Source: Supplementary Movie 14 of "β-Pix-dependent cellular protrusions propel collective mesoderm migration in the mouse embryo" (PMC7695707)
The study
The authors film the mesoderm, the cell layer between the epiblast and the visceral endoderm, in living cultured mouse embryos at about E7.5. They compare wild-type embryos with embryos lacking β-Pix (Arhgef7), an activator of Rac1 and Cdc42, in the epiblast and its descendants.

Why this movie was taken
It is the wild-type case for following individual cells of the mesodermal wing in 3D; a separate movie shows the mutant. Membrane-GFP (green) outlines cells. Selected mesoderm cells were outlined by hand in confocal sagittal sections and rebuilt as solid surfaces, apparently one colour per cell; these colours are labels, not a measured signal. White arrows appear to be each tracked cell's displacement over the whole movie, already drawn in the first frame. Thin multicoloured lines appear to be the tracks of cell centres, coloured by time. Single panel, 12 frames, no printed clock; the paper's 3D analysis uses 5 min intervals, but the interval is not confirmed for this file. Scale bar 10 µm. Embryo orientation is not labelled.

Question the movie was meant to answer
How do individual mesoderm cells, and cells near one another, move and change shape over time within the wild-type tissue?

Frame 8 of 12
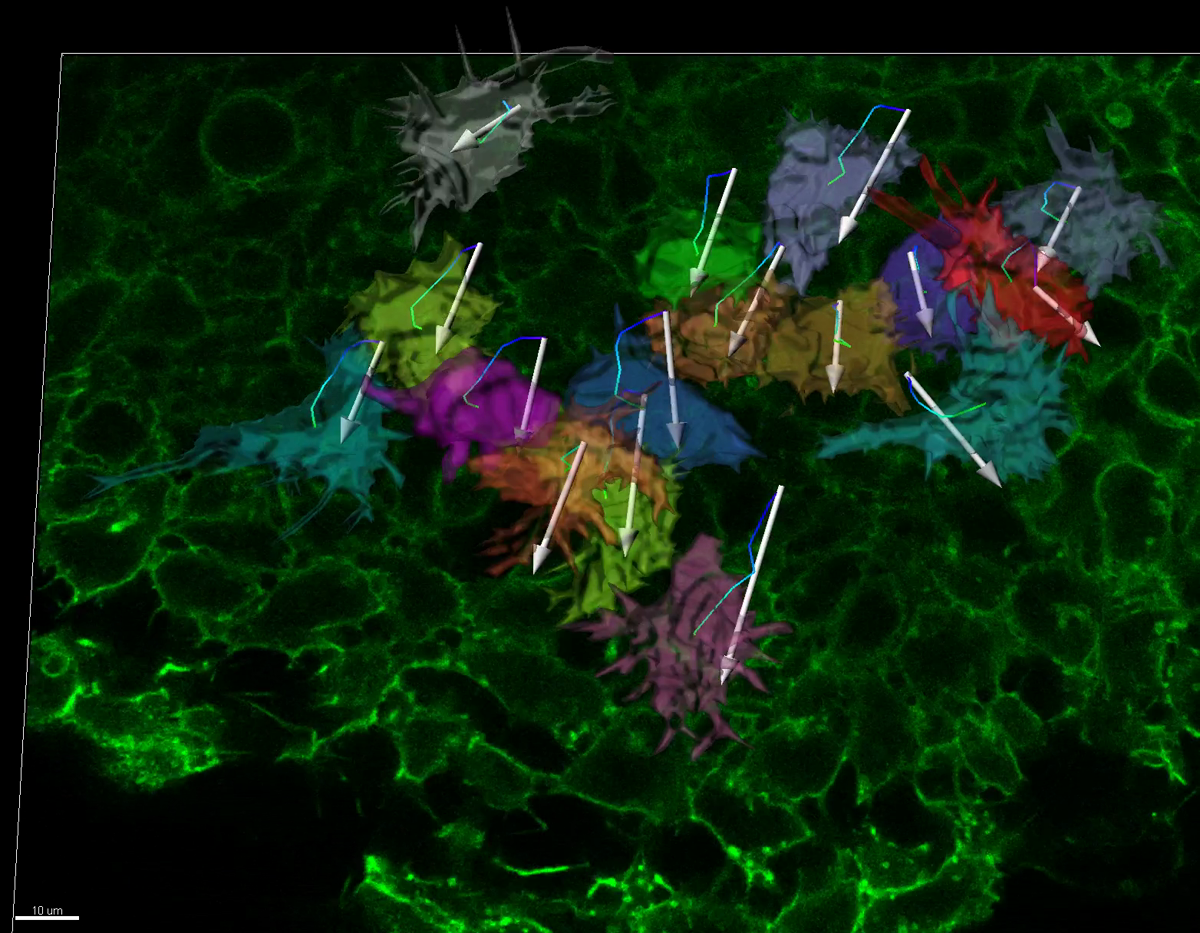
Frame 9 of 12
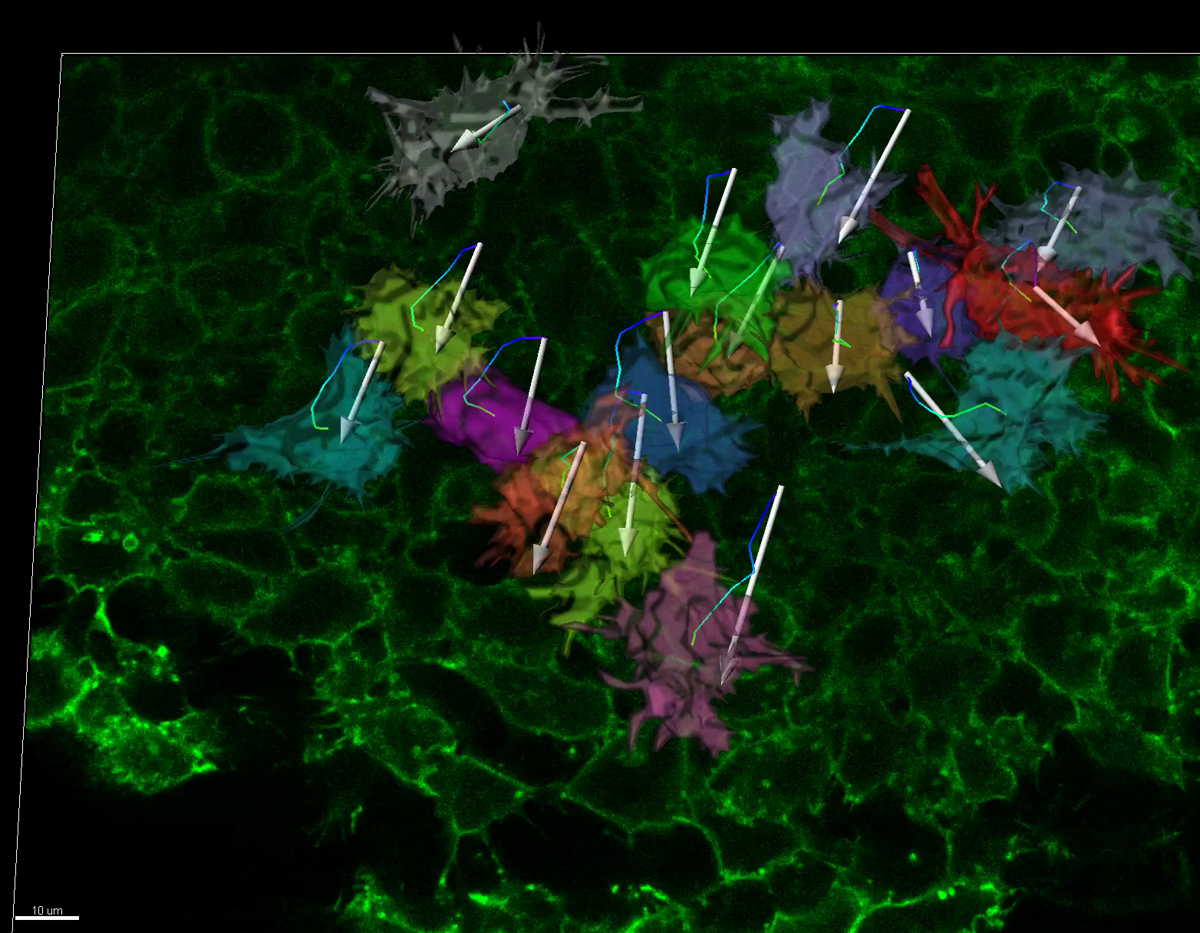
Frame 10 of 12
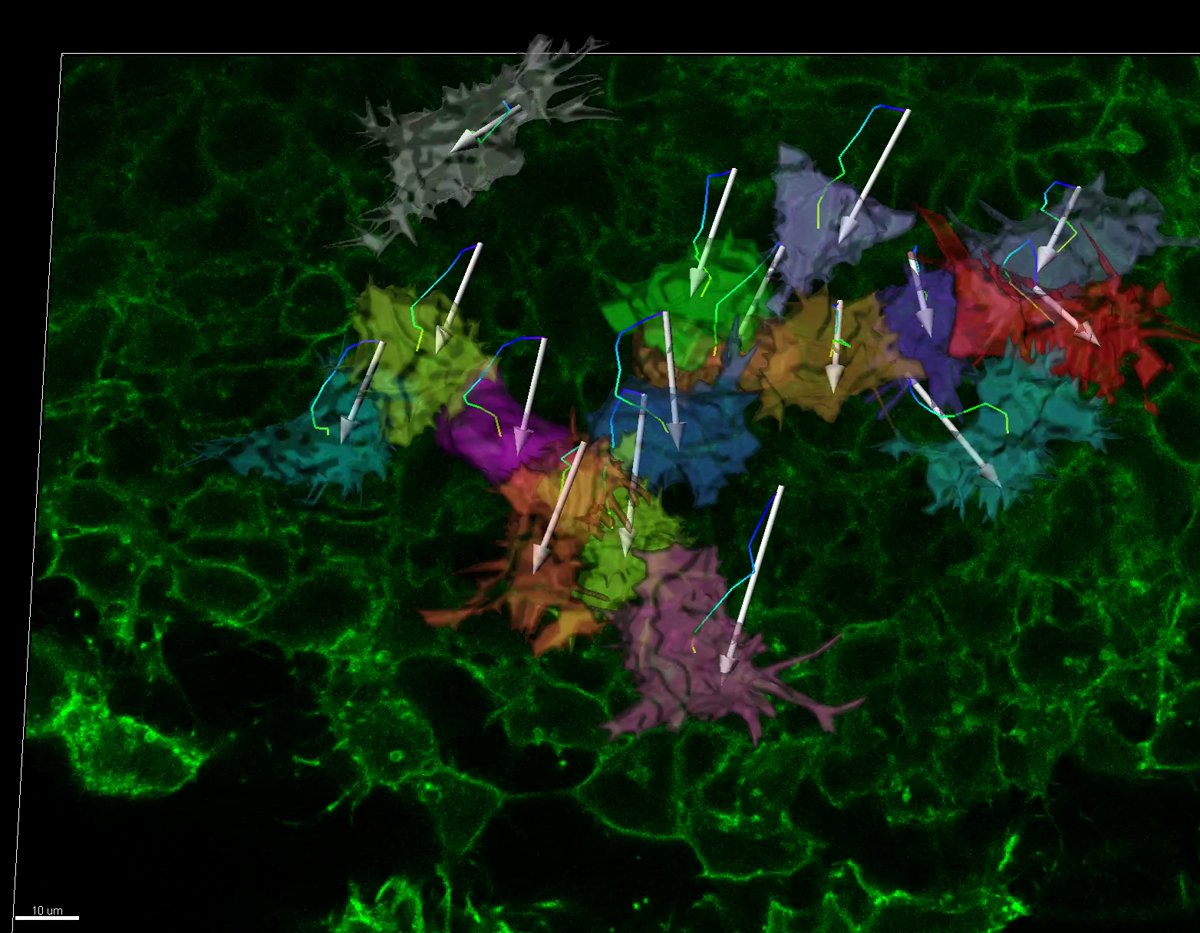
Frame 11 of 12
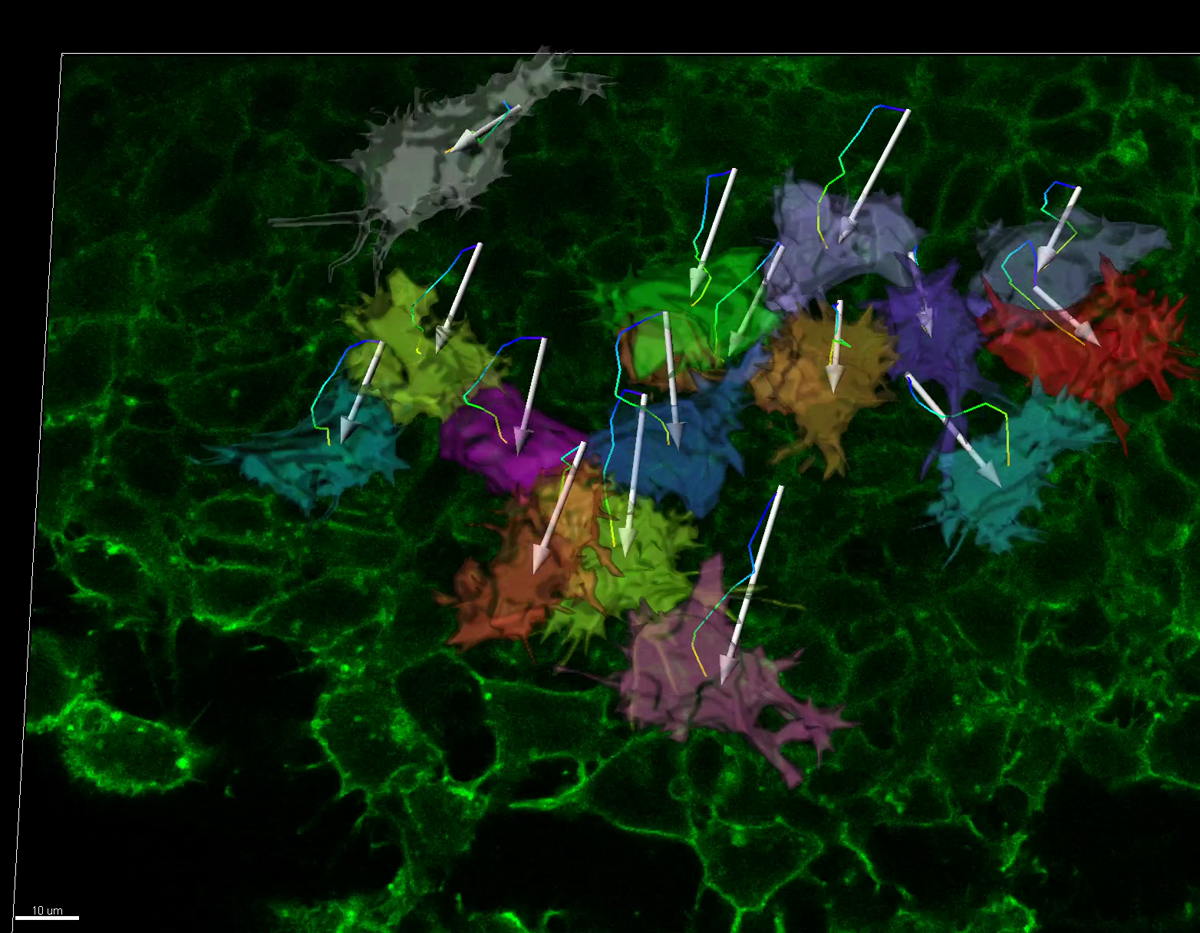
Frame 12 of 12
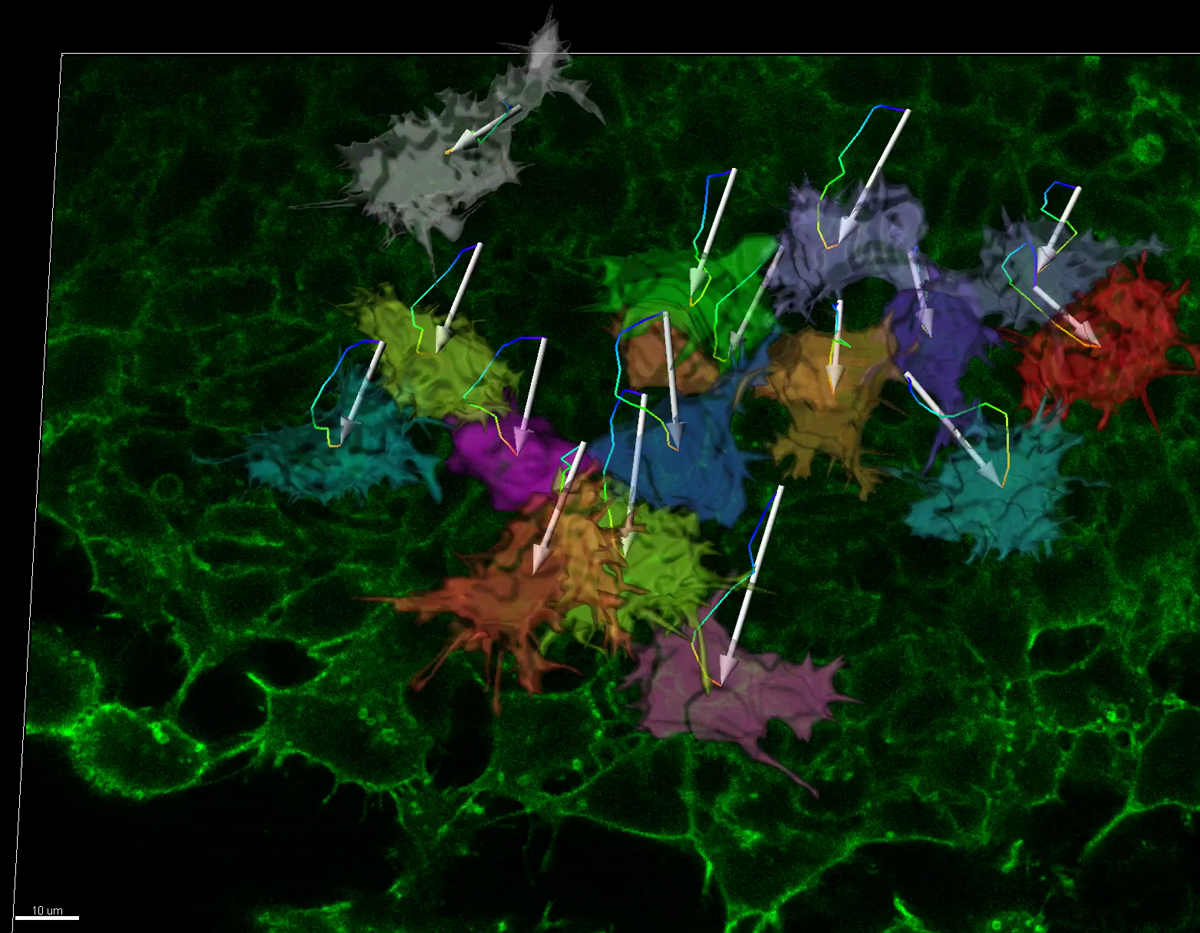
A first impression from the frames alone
Two neighbouring mesoderm cells travel past each other in opposite lateral directions. The frames show the spiky flank cell moving outward and marginward while the cell behind it moves inward, so their lateral order changes by frame 12. Their pre-drawn displacement arrows also point to opposite sides. Rigid drift cannot give adjacent cells opposite lateral headings. Inference: this is a local neighbour exchange, perhaps set off by contact repulsion or by one cell filling space the other vacates. The notes treat this flank as diverging together, but it may contain counterflow at single-cell scale. Projection leaves open that the two cells pass at different depths.

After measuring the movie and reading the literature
Two neighbouring mouse mesoderm cells swap sides
In one normal mouse embryo, 1 of 25 pairs of nearby tracked mesoderm cells slid past each other sideways within about 15 to 20 minutes, a known kind of behaviour shown here at the level of single cell surfaces.

Mesoderm cells in the E7.5 mouse wing are described by this paper as moving together, distally and anteriorly. The first reader saw a spiky red cell at the rear flank move outward while the slate cell behind it moved inward.

The depth of the two cells during the crossing, their 3D contact and the cause could not be tested.

The event itself is there, once: 1 of 25 close pairs among 16 cells in one embryo both swaps lateral order and has opposite lateral headings. Opposite lateral sign alone is unremarkable (11 of 25). In frames 8-12 red moves 13.5 um posteriorly and slate 3.9 um anteriorly; two drift references keep the signs opposite. Over the whole movie, though, subtracting drift leaves slate with only 1.8 um inward. The counterflow is therefore a brief episode in frames 9-12. A second rendering of the same embryo shows the joining line turning from 42 to 122 degrees at almost constant distance: the cells slide around one another.

In projection, red draws away from the purple cell while slate closes from 36 px to 2 px. Thin red protrusions may still touch purple. Movie 12 places both cells in one thin layer with overlapping depths at one time point, which favours a real exchange but does not settle it.

Global shear does not explain the pair: a fit to the other 14 cells leaves opposite lateral residuals, whichever one cell is dropped. A fit to six neighbours leaves slate moving forward in 6 of 6 drops but cannot decide whether red follows the rearward-fanning flank. That slate fills vacated space is inferred. Repulsion is untested here; published work reports no contact inhibition of locomotion in this tissue, although 5 of 24 colliding pairs separated at once.

The pair is the extreme of the wild-type movie (heading difference 73 degrees against a median of 19). In the one mutant movie the median is 59 degrees (15 pairs), so the authors' contrast stands. Their figures show these cells, and Fig. 2c includes a few nearly posterior angles, but the exchange is not plotted; Fig. 6h leaves the pair out.

The general behaviour is in print: neighbouring mouse mesoderm nuclei cross over (PMC3704669), paths meander (PMC6450669), and continual neighbour exchange is cited (PMC12170898). What remains is one well-resolved example of a known behaviour.

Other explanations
1. Different depths, overlapping only in projection: for, surfaces overlap in projection in frames 2-7 and depth at the crossing is unavailable; against, overlapping depth ranges in Movie 12 and abutting outlines in frames 11-12. About 20%.
2. Smooth local divergence or shear alone: for, red could be explained by the six-cell fit and teal and purple also go rearward; against, slate is not explained in any of 6 drops or by the 14-cell fit. About 15%.
3. Outlining or identity error: surfaces are hand-drawn (Supplementary Fig. 4), visible red mask area halves at frame 6; against, colours and shapes are consistent in frames 8-12 in two renderings, which share the same outlines and so are not independent of this error. About 5%.
4. Rigid drift: cannot change relative motion. Under 1%.
Contact repulsion is a cause for the exchange, not an alternative to it: untested here; the pair remains close during the crossing, and mouse mesoderm is reported to lack contact inhibition of locomotion, though 5 of 24 colliding pairs there separated at once. About 5%.
All percentages are judgements.

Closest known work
Nearest, passages opened: PMC3704669, mouse mesoderm nuclei; triangles joining neighbours intersect after 3 h, so cells migrate individually. Same phenomenon, nuclei only, longer time scale.
PMC6450669, passages opened: mouse mesoderm paths meander, neighbours mostly run parallel; 16 of 24 colliding pairs stay attached 2.5 h, 3 about 1 h, 5 separate instantly; no contact inhibition of locomotion.
PMC12170898, passages opened: cites Dominguez et al. 2023 for cells continually exchanging neighbours; Dominguez itself not read.
PMC12578438, passages opened: chick, transient motion toward the streak, local alignment with individual randomness.
Left as new: only the whole-surface view of one exchange in a movie captioned unidirectional.

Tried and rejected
Mask centroids distorted by overlap; spheres used instead. First landmark trace began at a wrong position and was redone; match 0.84-0.96 in frames 8-12, down to 0.52 earlier, so not used earlier. The landmark may itself be a moving cell. Local upper-right patches 0-29 per step, too few to be the main reference. Movie 1 automatic linking failed. Movies 14 and 16 are rendered from different views; their displacements were not merged. The earlier statement that red follows its neighbours was withdrawn after dropping cells one at a time. Mutant comparison is one embryo, 13 cells, arrows read by eye; drift not subtracted there.

